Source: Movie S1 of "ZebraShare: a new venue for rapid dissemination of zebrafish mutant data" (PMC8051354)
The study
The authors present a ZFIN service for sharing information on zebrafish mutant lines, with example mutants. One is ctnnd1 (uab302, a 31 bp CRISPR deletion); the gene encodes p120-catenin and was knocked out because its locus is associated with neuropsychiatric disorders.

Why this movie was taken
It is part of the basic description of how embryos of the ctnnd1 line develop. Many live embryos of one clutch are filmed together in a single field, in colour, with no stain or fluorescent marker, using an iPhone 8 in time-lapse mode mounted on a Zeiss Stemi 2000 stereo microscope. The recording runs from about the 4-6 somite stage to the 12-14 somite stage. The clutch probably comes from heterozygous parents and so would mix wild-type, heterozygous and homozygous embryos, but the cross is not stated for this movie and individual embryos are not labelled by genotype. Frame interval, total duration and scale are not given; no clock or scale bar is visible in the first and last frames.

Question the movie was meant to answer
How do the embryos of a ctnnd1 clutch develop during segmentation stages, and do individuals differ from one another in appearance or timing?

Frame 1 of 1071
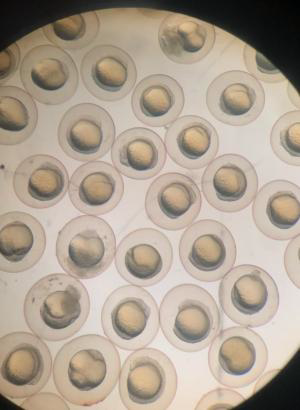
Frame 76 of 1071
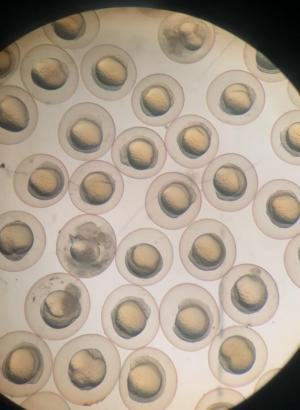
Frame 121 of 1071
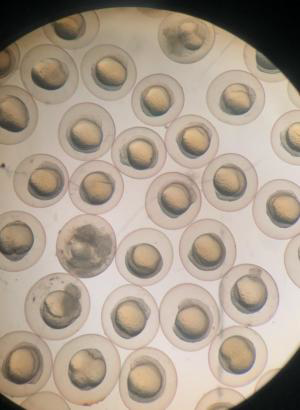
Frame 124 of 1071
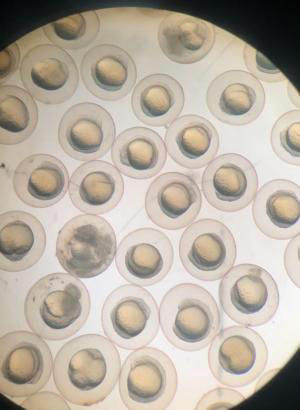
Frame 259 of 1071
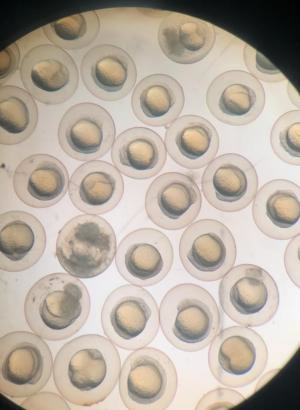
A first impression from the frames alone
Several failing embryos look like incomplete epiboly, with yolk left outside a tissue margin, rather than segmented embryos that later loosen. Seen: from frame 1 the centre-left embryo has a darker cap on one half with a clear boundary and a pale dome of yolk beyond it. The side-bulge embryo has a persistent curved edge across its yolk, with tissue on one side and clear yolk on the other. The upper-left embryo has a dark cap on only one side. The lobed-yolk and lower-right embryos have indented yolks and no clear axis. The side-bulge breach opens on the pale yolk beyond the curved edge. Established: embryos that fail to complete epiboly leave part of the yolk without enveloping epithelium, and the yolk cell can then burst; E-cadherin loss and defects of the marginal actin ring disturb epiboly in zebrafish. Inference: the curved edge may be an arrested blastoderm margin, which would explain breaches on clear yolk better than general tissue loosening. The defect would then date from gastrulation, before filming began. Folds of a displaced axis could look similar at this resolution.

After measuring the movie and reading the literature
No clear sign of stalled yolk covering
In a zebrafish clutch carrying a cell-adhesion mutation, the dark caps, curved edges and dents that suggested some dying embryos had never covered their yolk also appear in siblings that survive the film, so the film does not support that idea, although it starts too late to exclude it.

What cannot be tested comes first. Epiboly ended before filming, and the enveloping layer is invisible at about 36 pixels per embryo. A colour test meant to show whether escape sites lie on tissue failed: it tracked lighting in survivors, and its readings, taken literally, did not favour my view in four of five embryos.

The proposal is that several dying embryos kept yolk outside an arrested tissue margin. Part of the observation holds. The side-bulge embryo has a curved line across its yolk until it collapses, and a second breach opens at frames 595-599 on pale yolk beside that line. Lobed and lower-right embryos are indented from the start.

The signs do not separate dying embryos from survivors. The dark side faces the same way in all 16 survivors as in the six dying embryos analysed, although the upper-left cap is stronger than any survivor's. Three of 16 survivors carry a comparable line; in one it is curved, moves to the rim and the embryo develops on. A further survivor is indented. The side-bulge line lies within the survivors' range of size and strength, but it persists. The centre-left dome bulges up during filming and is therefore not a static patch of bare yolk.

Timing gives mixed support to the alternative. Gradual shedding precedes an abrupt change in three of six (upper-left 349 then 777; right 199 then 501-575; side-bulge from the start, then 601). The lower-right embryo sheds without collapse. The lobed embryo goes the other way, changing shape at 477 before measured escape at 511, and centre-left is undecidable. By eye, shedding starts at visible tissue in three of six. Abrupt changes occur in five of six dying embryos and in no survivor to a comparable degree.

The source paper already reports disintegration after gastrulation, starting at head or tailbud, with 24 of 24 separately genotyped dying embryos homozygous. All Figure 5 panels were viewed; none scores epiboly. In frogs, p120 knockout delayed or disrupted blastopore closure in 30 of 42 embryos before most died, so the idea is plausible in principle. I give a closure defect in the side-bulge or centre-left embryo about 14%. Cause and mechanism are untested here. Loss of cohesion after gastrulation, as published, remains the better account at about 70%. The deciding experiment is filming genotyped embryos from sphere to tailbud with the enveloping layer labelled.

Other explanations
1) Incomplete epiboly in one or a few embryos (about 15%; best case SB, then CL). For: SB's persistent line and late breach on pale yolk; UL's strong cap; frog p120 knockouts with delayed blastopore closure. Against: caps, lines and dents also in survivors; long axis rim in RT, tissue on two sides in LR and LB by eye; paper says embryos gastrulate. Needs filming from sphere to tailbud; cannot be run here.
2) Weak covering epithelium after complete epiboly, tearing secondarily (about 35%, compatible with the main account). For: abrupt changes in 5 of 6 failing embryos and none comparable in 16 survivors. Against: layer not visible.
3) Folded or displaced axis producing LB/LR dents (about 25%, compatible). Against: one surviving border embryo is indented too, so view angle may suffice.
4) Poor-quality eggs unrelated to genotype (about 5%). Against: the paper's genotyping of dying embryos, though not of these.

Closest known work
Nearest opened: PMC8051354 (same movie; disintegration reported, embryos said to gastrulate, epiboly not scored) and PMC7372553 (opened, checks: frog CTNND1 CRISPR, delayed or disrupted blastopore closure 30/42 versus 2/30, then most die by neurula from lost epithelial integrity, data not shown; differs in species and mosaic edits). Left as new: nothing demonstrated; only the untested suggestion that a zebrafish mutant such as SB has a closure defect. Also opened: PMC2652113 (betty boop, margin constricts at 50% epiboly and yolk bursts; earlier, maternal-effect), PMC2700972 (EpCAM plus E-cadherin loss, lysis at mid gastrulation), PMC2853574 (Chp knockdown, delayed yolk-plug closure, severe cases dead before 24 hpf). Abstract only: PMC7398255 (mouse p120 loss lethal). Not opened: Hsu et al. 2012 ctnnd1 morphants and Kane 2005 half baked, known from citations only.

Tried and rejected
Rim-greyness test for tissue at escape sites: failed on survivors, so tissue location rests on eye only. Yellow-area trace: ruined by the colour step at frames 123-125. Mask-based shading: under-segmented CL, UL, n16 (UL also extreme there), replaced by circle fits. Lower-left edge radius: jumps to inner edge in SB and falsely drops in survivor n13; replaced by kymographs and abrupt-change scores. The abrupt-change score has a settling step at frame 9 in most embryos (0.018-0.038) and masks frames 105-140. Ring darkening also flags survivors late: n11 from 691, n13 from 565, so late onset alone is not proof of escape. First ridge script failed, rerun. Off-centre crops. My earlier wording that most first losses lie at tissue is withdrawn: 3 of 6 by eye.

